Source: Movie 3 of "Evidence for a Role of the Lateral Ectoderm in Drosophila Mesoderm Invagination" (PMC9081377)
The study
The authors use live imaging, laser treatments and computer modelling in early Drosophila embryos to ask whether the ectoderm beside the mesoderm plays a mechanical part in ventral furrow formation.

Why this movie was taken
It measures tissue movement in one untreated wild-type embryo, by two-photon imaging. E-cadherin-GFP marks cell membranes (green in the cross-section, grey in the surface view); Sqh-mCherry reports myosin (magenta). Top: ventral surface view, with tracked cells on one side of the ventral midline outlined in colour and numbered. Bottom left: cross-section of the same embryo, ventral side up. Bottom right: plot of each tracked cell's medial-lateral (ML) centroid position (solid lines, colours matching the outlines) and invagination depth D (dashed), the distance from the vitelline membrane to the apex of the ventral-most cell. Stacks were taken every 34 s; clock in min:s, 00:00 to 22:40. Imaged region about 171 by 33 µm; no scale bar.

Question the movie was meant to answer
How do the speeds of furrow deepening and of lateral cell movement change over time, and how do they relate to each other?

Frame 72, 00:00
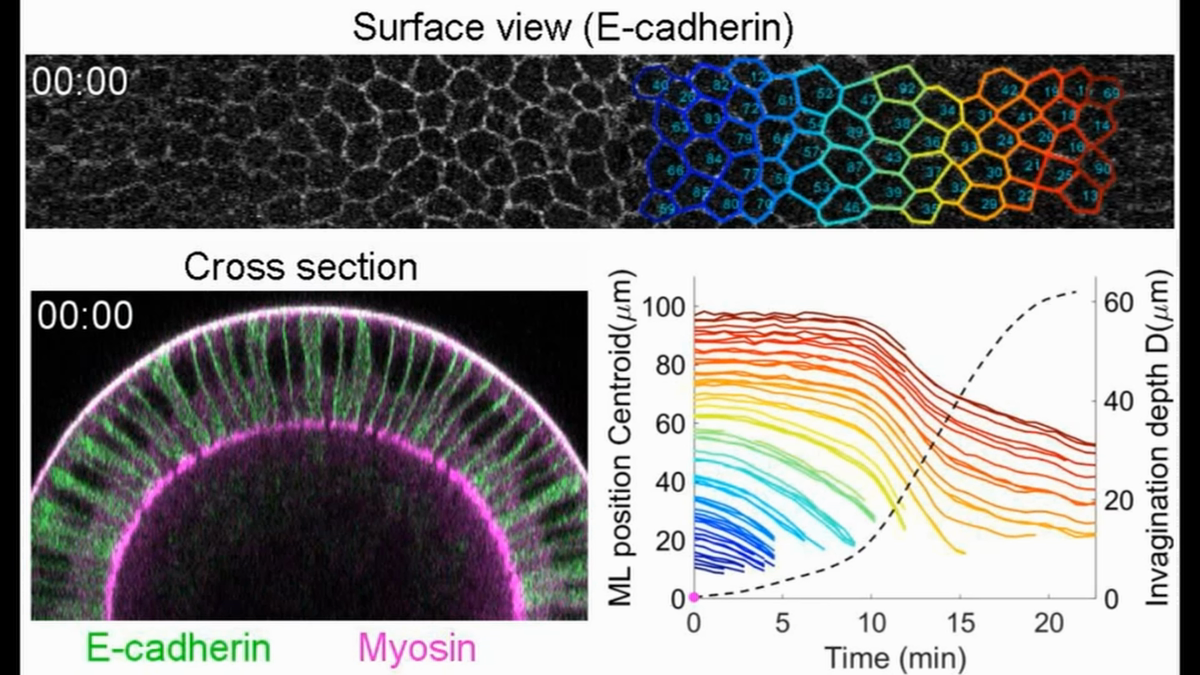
The embryo is a single-layered epithelium wrapped around yolk, and its ventral strip, the future mesoderm, is about to fold inward. From other work, Twist and Snail specify a band roughly 18 cells wide. Fog and T48 signalling then activates Rho1 in these cells, and actomyosin contracts their apices. Because adherens junctions couple neighbouring cells, this tension reaches the flanking ectoderm. The cells first lengthen with little inward movement, then shorten as the furrow rapidly invaginates. The experiment asks whether ectoderm moves toward the midline only because it is pulled, or contributes force itself; timing its movement against furrow depth constrains that question, though correlation alone cannot settle it.

At 00:00 the tissue is still unfolded. E-cadherin-GFP outlines tall columnar cells whose apices follow the vitelline membrane, so depth D is essentially zero. Ventral apices show no strong constriction yet. Myosin is concentrated at the basal side, as expected from the contractile rings left by cellularization; the bright outer rim probably includes vitelline autofluorescence, so it cannot be read as apical myosin. Tracked cells extend from about 10 to nearly 100 µm from the midline, probably spanning mesoderm and ectoderm, although no fate marker shows the boundary.

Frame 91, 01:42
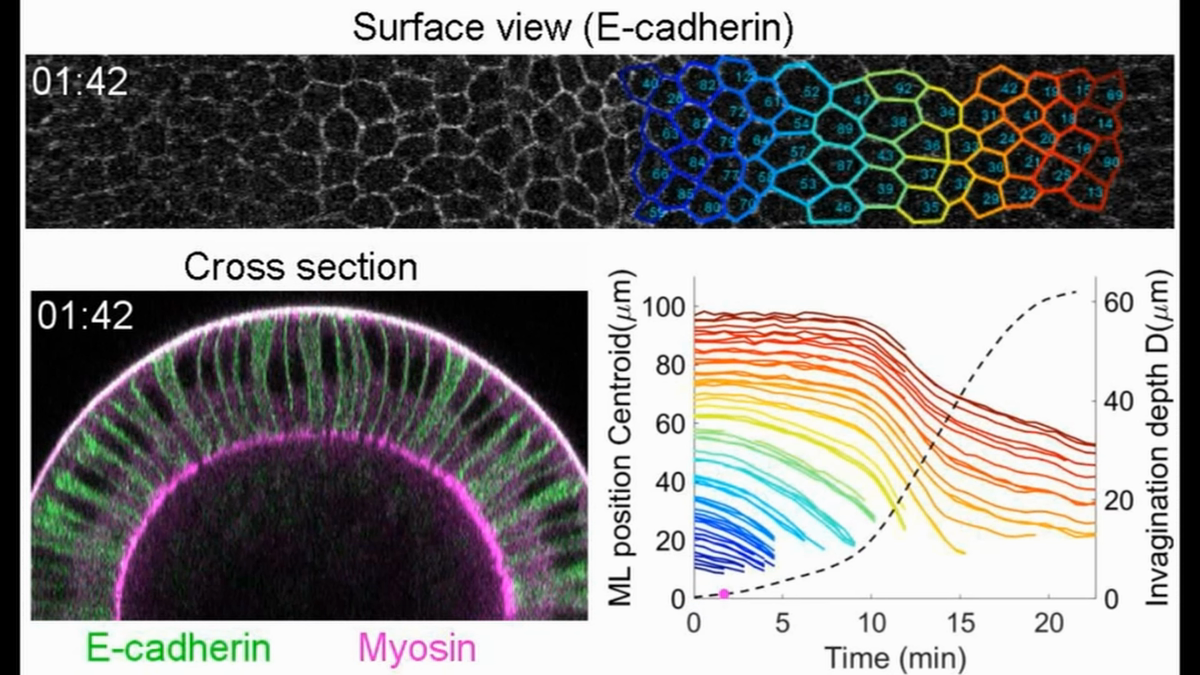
The epithelium is still lengthening apicobasally while the first apical narrowing begins near the midline. The basal myosin front moves yolkward by roughly a tenth of ventral cell height, as the apices stay against the vitelline membrane and D rises only to about 1 µm. Because the front also advances by about 3 µm along the flanks, the last stage of cellularization probably explains much of this lengthening, with ventral constriction perhaps adding to it. Basal myosin looks thinner ventrally than laterally, consistent with the basal myosin loss known in mesoderm, although some of that difference was already present at the start.

At the surface, E-cadherin outlines become smaller and more crowded beside the midline. The nearest tracked cells shift medially by about 1.5–2 µm and those 20–40 µm out by about 2.5–3.5 µm. Some cells 30–60 µm out widen toward the midline, as expected if constricting neighbours pull on them through junctions. Cells beyond about 60 µm do not move medially yet, so early movement is local and precedes appreciable furrow depth. Distinct apical myosin still cannot be resolved against the bright rim.

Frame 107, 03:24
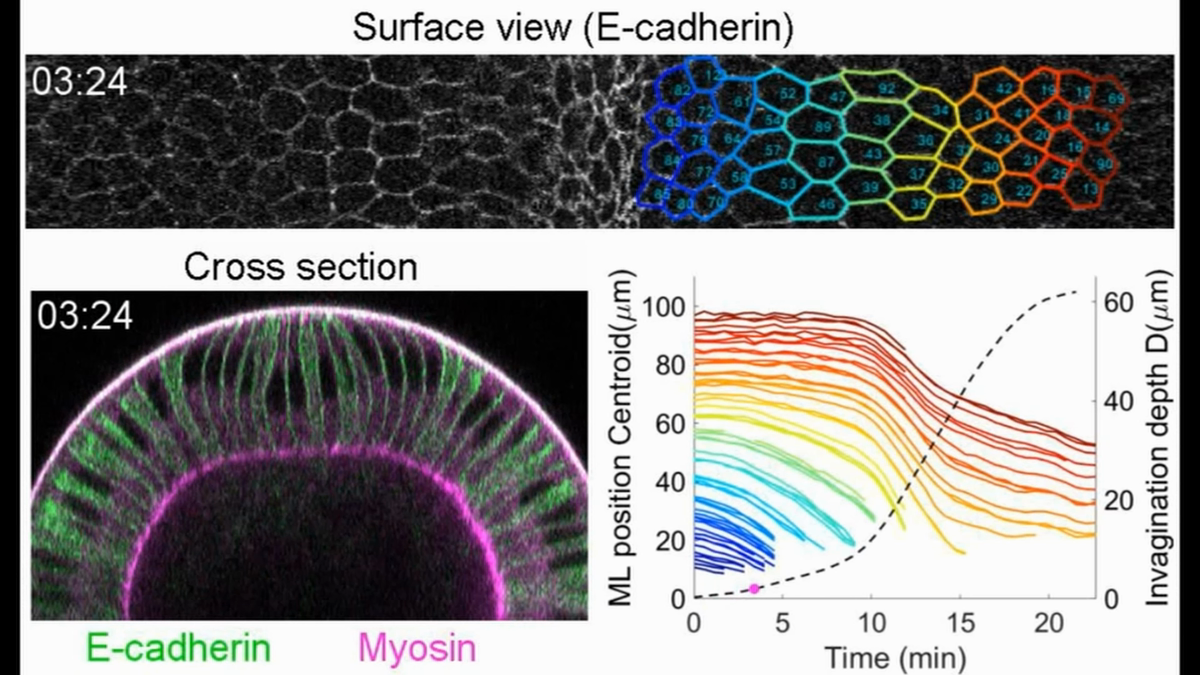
Ventral apices are now constricting strongly, and their inward pull is spreading through the junctions before the tissue folds. Beside the midline, E-cadherin outlines have crowded into small, bright cells, and the innermost tracked cells drop out, probably because their outlines become too compressed to follow. The next cells out, to about 35 µm, move medially by about 4.5–5.5 µm, those 40–50 µm out by 3–4.5 µm, and those beyond 80 µm by 1 µm or less. Cells between the two zones stretch along the medial-lateral axis, as expected for tissue yielding to a pull.

In cross-section, lateral membranes now lean and curve toward the ventral apices, and ventral cells have lengthened by roughly another tenth. The basal front advances about 4 µm ventrally but only 1–2 µm laterally and flattens, so constriction probably adds to lengthening beyond late cellularization: with volume roughly conserved, cytoplasm squeezed from narrowing apices moves basally. The dark, unlabelled ovals in these cells, probably nuclei, also start to sink toward the bases, which fits that flow. D has reached only about 2 µm, so medial movement still far outpaces deepening.

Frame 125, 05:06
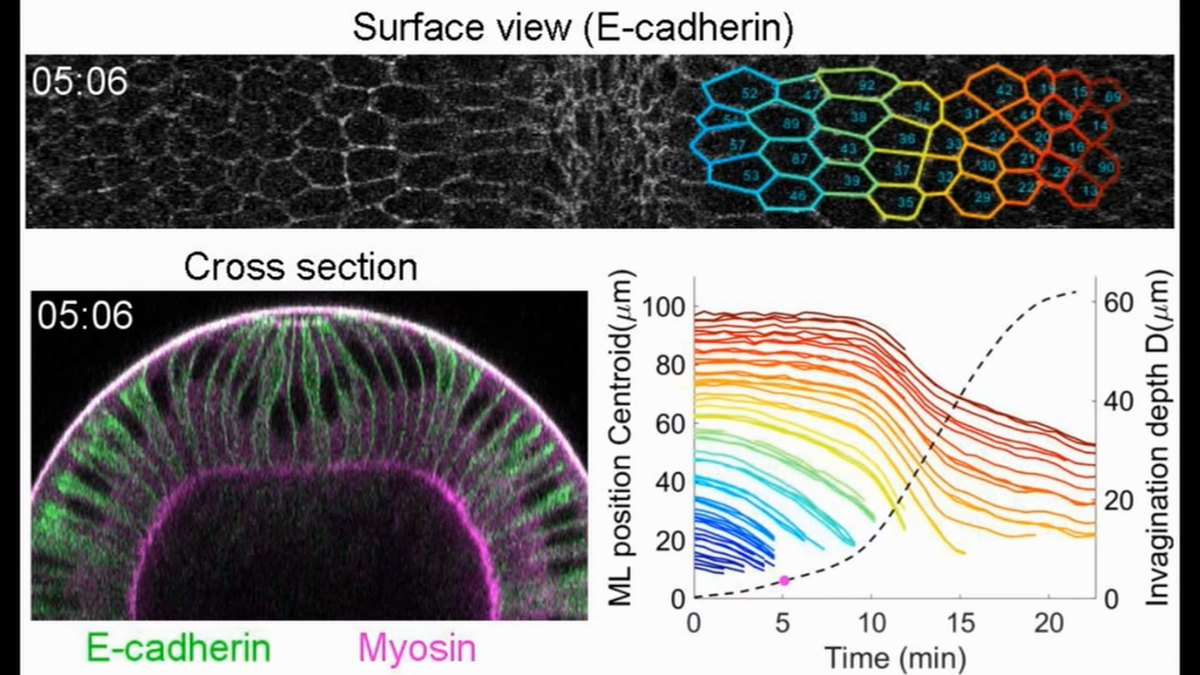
The mesoderm is still in its lengthening phase, but its constricted zone has widened and the flanking cells are being drawn in faster. Sqh-mCherry now appears as patches across the ventral apices and, by 05:06, as a thin row with E-cadherin, separated from the vitelline membrane by a narrow dark gap. This is the first apical myosin distinguishable from the rim, and the apices have just begun to come away. The narrowed outlines are crowded and many are longer along the anterior-posterior axis. The innermost tracked cells are lost, more likely to compression or slight sinking than to internalization, since D is only about 3.5 µm.

Cells 30–45 µm out move medially by about 5–7 µm, against 1.5 µm of deepening, while those beyond about 80 µm barely shift. Cells beside the constricted zone, on both sides, are stretched medial-laterally, so their yielding probably absorbs much of the pull. In other embryos such stretched cells are the peripheral, non-constricting mesoderm [PMC4846315].

Ventral membranes converge apically in a tighter fan, and the cells lengthen by roughly another tenth as their basal front advances more than the flanks. The probable nuclei drop by about 10 µm, supporting basal flow of cytoplasm [PMC7054018]. Ventral basal myosin is also weaker than lateral, which probably lets the cell bases expand.

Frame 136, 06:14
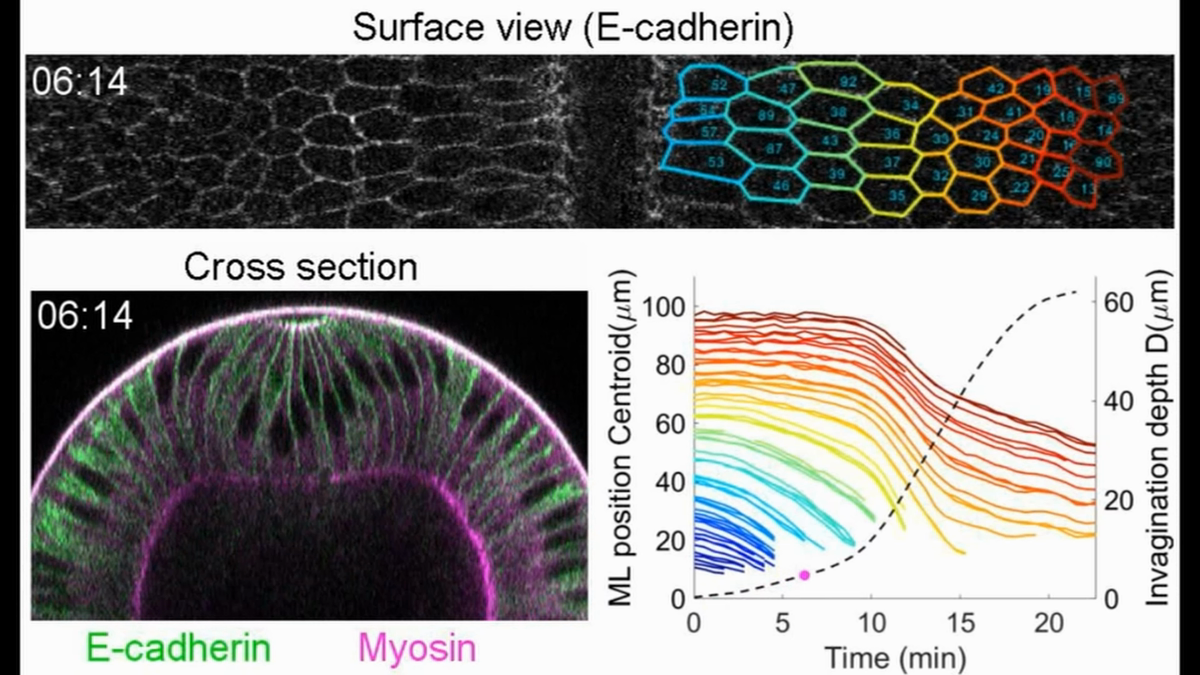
The gap above the constricted ventral apices has widened into a shallow dip that begins the furrow. E-cadherin outlines disappear from a strip at the midline, about 10 µm wide, because these cells sink below the sampled surface. In cross-section the same apices form a bright, tight row just beneath the rim, and Sqh-mCherry strengthens along it from separate patches into a nearly continuous band. Contractile myosin is therefore building up where the cells narrow most.

D reaches only about 4.5–5 µm, a gain of roughly 1 µm, while the innermost tracked cells move medially by about 6 µm, those next to them by 3–5 µm, and the farthest hardly at all. The innermost cells lengthen toward the midline and narrow along the anterior-posterior axis, consistent with being stretched by the contracting zone. The ventral basal front advances about 3 µm, more than the apices sink, and its myosin looks fainter and patchy, so ventral cells are still lengthening and rapid invagination has not begun.

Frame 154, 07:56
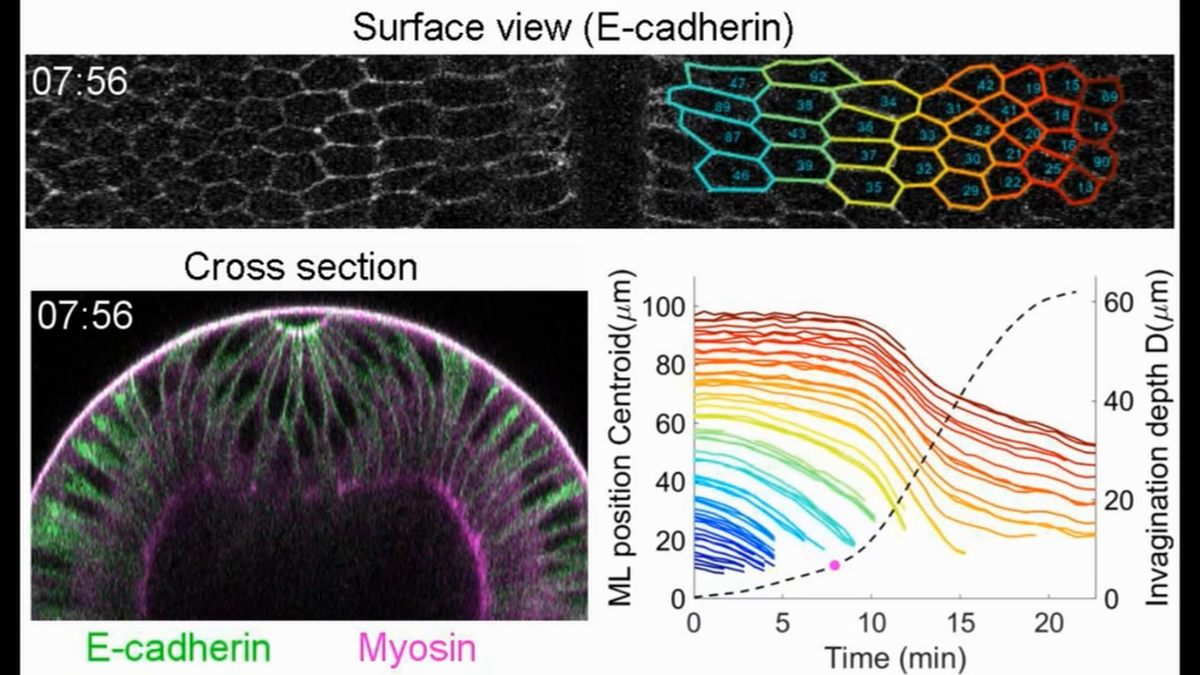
The ventral furrow is deepening into a cup, though the mesoderm has not yet begun its fast inward plunge. D rises from about 4.5 to nearly 7 µm, a little faster than before. The clustered apices now form a curved row overlapped by strong Sqh-mCherry, further evidence for contractile apical myosin there. The ventral cell bases advance only slightly more than the apices sink, so lengthening is probably levelling off. Ventral basal myosin is reduced to patches. The lateral sheet stays more continuous but is dimming too, so basal myosin loss is not confined to the ventral cells; it probably leaves the ventral bases easiest to widen.

The innermost tracked cells reach the edge of the furrow strip and drop out, yet that strip stays about 12 µm wide; flanking cells are therefore probably being compressed or drawn down at its rim. Cells just behind move medially by roughly 6–8 µm, the next rows by 3–5 µm, and the farthest by 1 µm or less. Medial-lateral stretching now reaches farther out, so the pull is spreading laterally, but distant ectoderm has not yet joined in appreciably.

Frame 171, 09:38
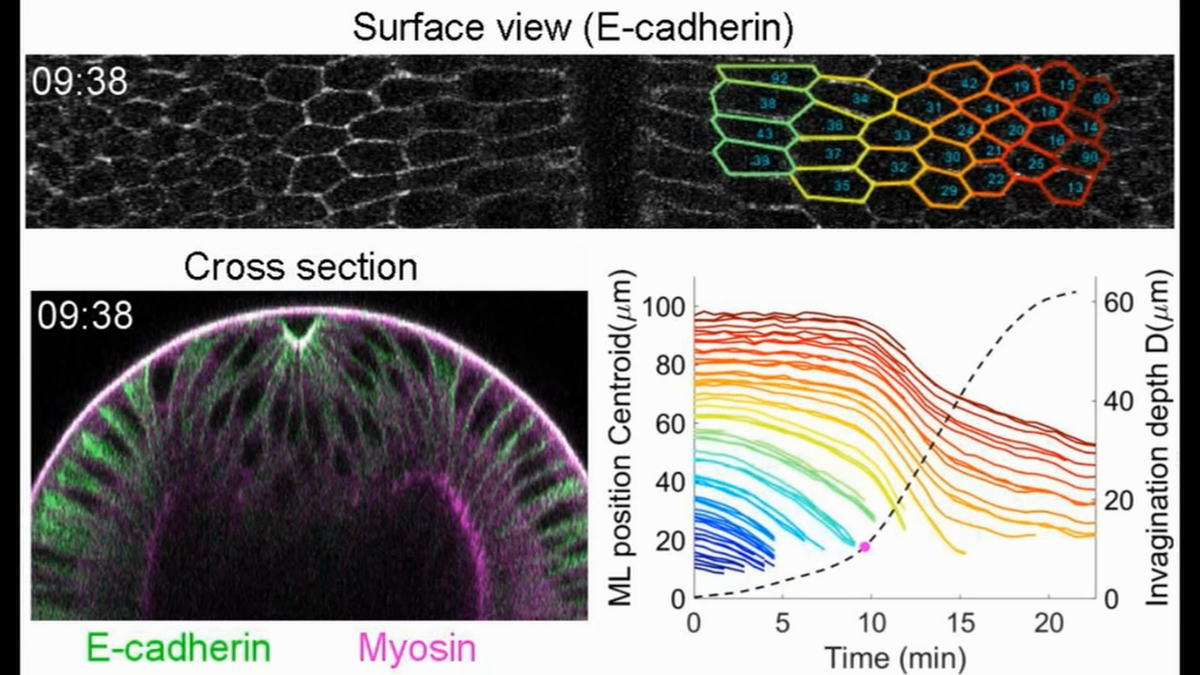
The furrow is sharpening from a cup into a V-shaped notch as deepening accelerates, and the mesoderm seems to be at the threshold of its rapid plunge. D rises from about 6.5 to 10 µm, roughly 2 µm/min, reaching about 3 µm/min in the last step. The ventral cells are near their maximum height, about 50 µm against 36 µm at the start, and clear shortening has not begun. Ventral basal myosin is now only faint fragments, while E-cadherin and Sqh-mCherry stay concentrated along the notch, so apical contraction is probably still active.

At the surface, the unseen midline strip narrows slightly as the furrow's shoulders approach each other. The innermost tracked row reaches the rim and drops out, probably bending inward. The next two rows move medially by 6–7 µm while stretching along that axis, and those behind them by 3.5–5 µm. The farthest cells now shift by about 2 µm, mostly after 08:30, the first coherent drift of distant ectoderm. It accompanies faster deepening, which fits pulling reaching them but does not exclude an ectodermal push.

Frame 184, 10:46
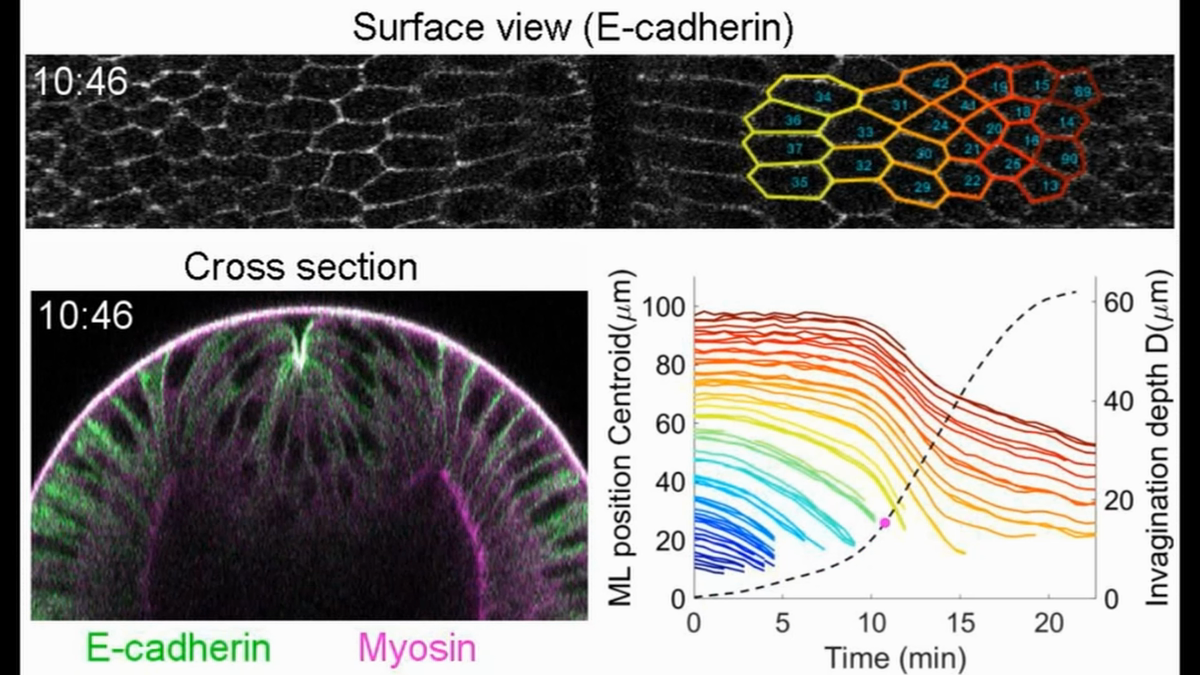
The mesoderm has entered its fast plunge, and the flanking ectoderm is now moving with it as a sheet. D climbs from about 10 to 15 µm, about 4 µm/min, double the previous rate. The V-shaped notch becomes a deeper, narrow slit, its apices still rich in E-cadherin and Sqh-mCherry. The faint ventral basal edge seems to advance less than the apices sink, so cells are probably switching from lengthening to shortening, which in other wild-type embryos happens at about 9 min [PMC8896829].

At the surface, the dark midline strip narrows to about 7 µm as the shoulders close in. The innermost tracked row drops out, while stretched outlines remain visible beside the furrow. The next rows move 7–8 µm medially, the middle rows 4–5 µm, and the farthest about 4.5 µm, over three times their previous speed. The lateral epithelium also loses about 1–2 µm of height. Thinning could mean that pulling stretches the sheet. Active shortening, which would make the ectoderm expand and push, would look similar; in other embryos the lateral ectoderm shortens even without a furrow [PMC8896829]. Medial rows still outrun lateral ones, which fits pulling, but a push remains possible.

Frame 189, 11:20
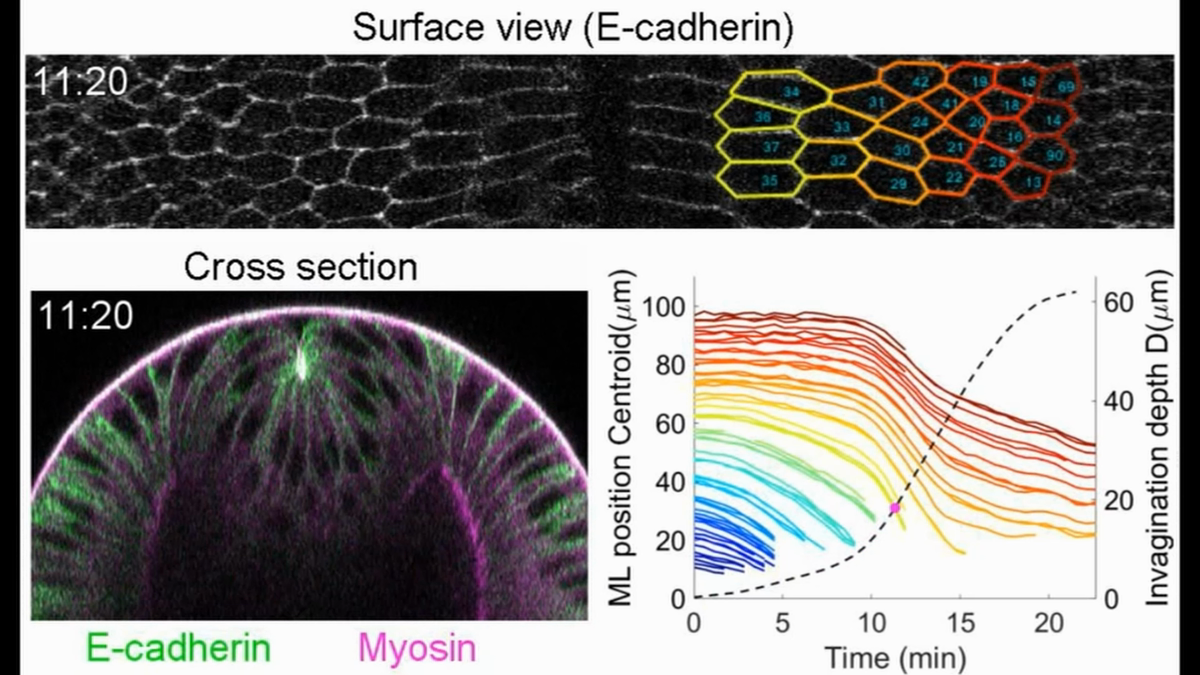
The furrow is plunging faster still and closing over: the mesoderm's open notch has become a narrow slit, with its flanking walls almost touching above a compact, deeper cluster of apices rich in E-cadherin and Sqh-mCherry. D rises from about 15.5 to 18.5 µm in 34 s, over 5 µm/min. The faint ventral basal edge advances by roughly 2 µm, somewhat less than the apices, which fits the start of cell shortening, though the edge is diffuse.

The ectoderm accelerates at the same time. The innermost tracked row moves about 6 µm medially, the next row 4.5 µm, the middle rows 3–4.5 µm and the farthest 2.5–3 µm, all at least as fast as in the previous interval. The dark midline strip does not narrow further, although the shoulders keep arriving, so cells at the rim are probably turning inward as fast as others replace them. The medial-to-lateral gradient persists, so the sheet is still being stretched, as pulling predicts; simultaneous acceleration cannot exclude an ectodermal push.

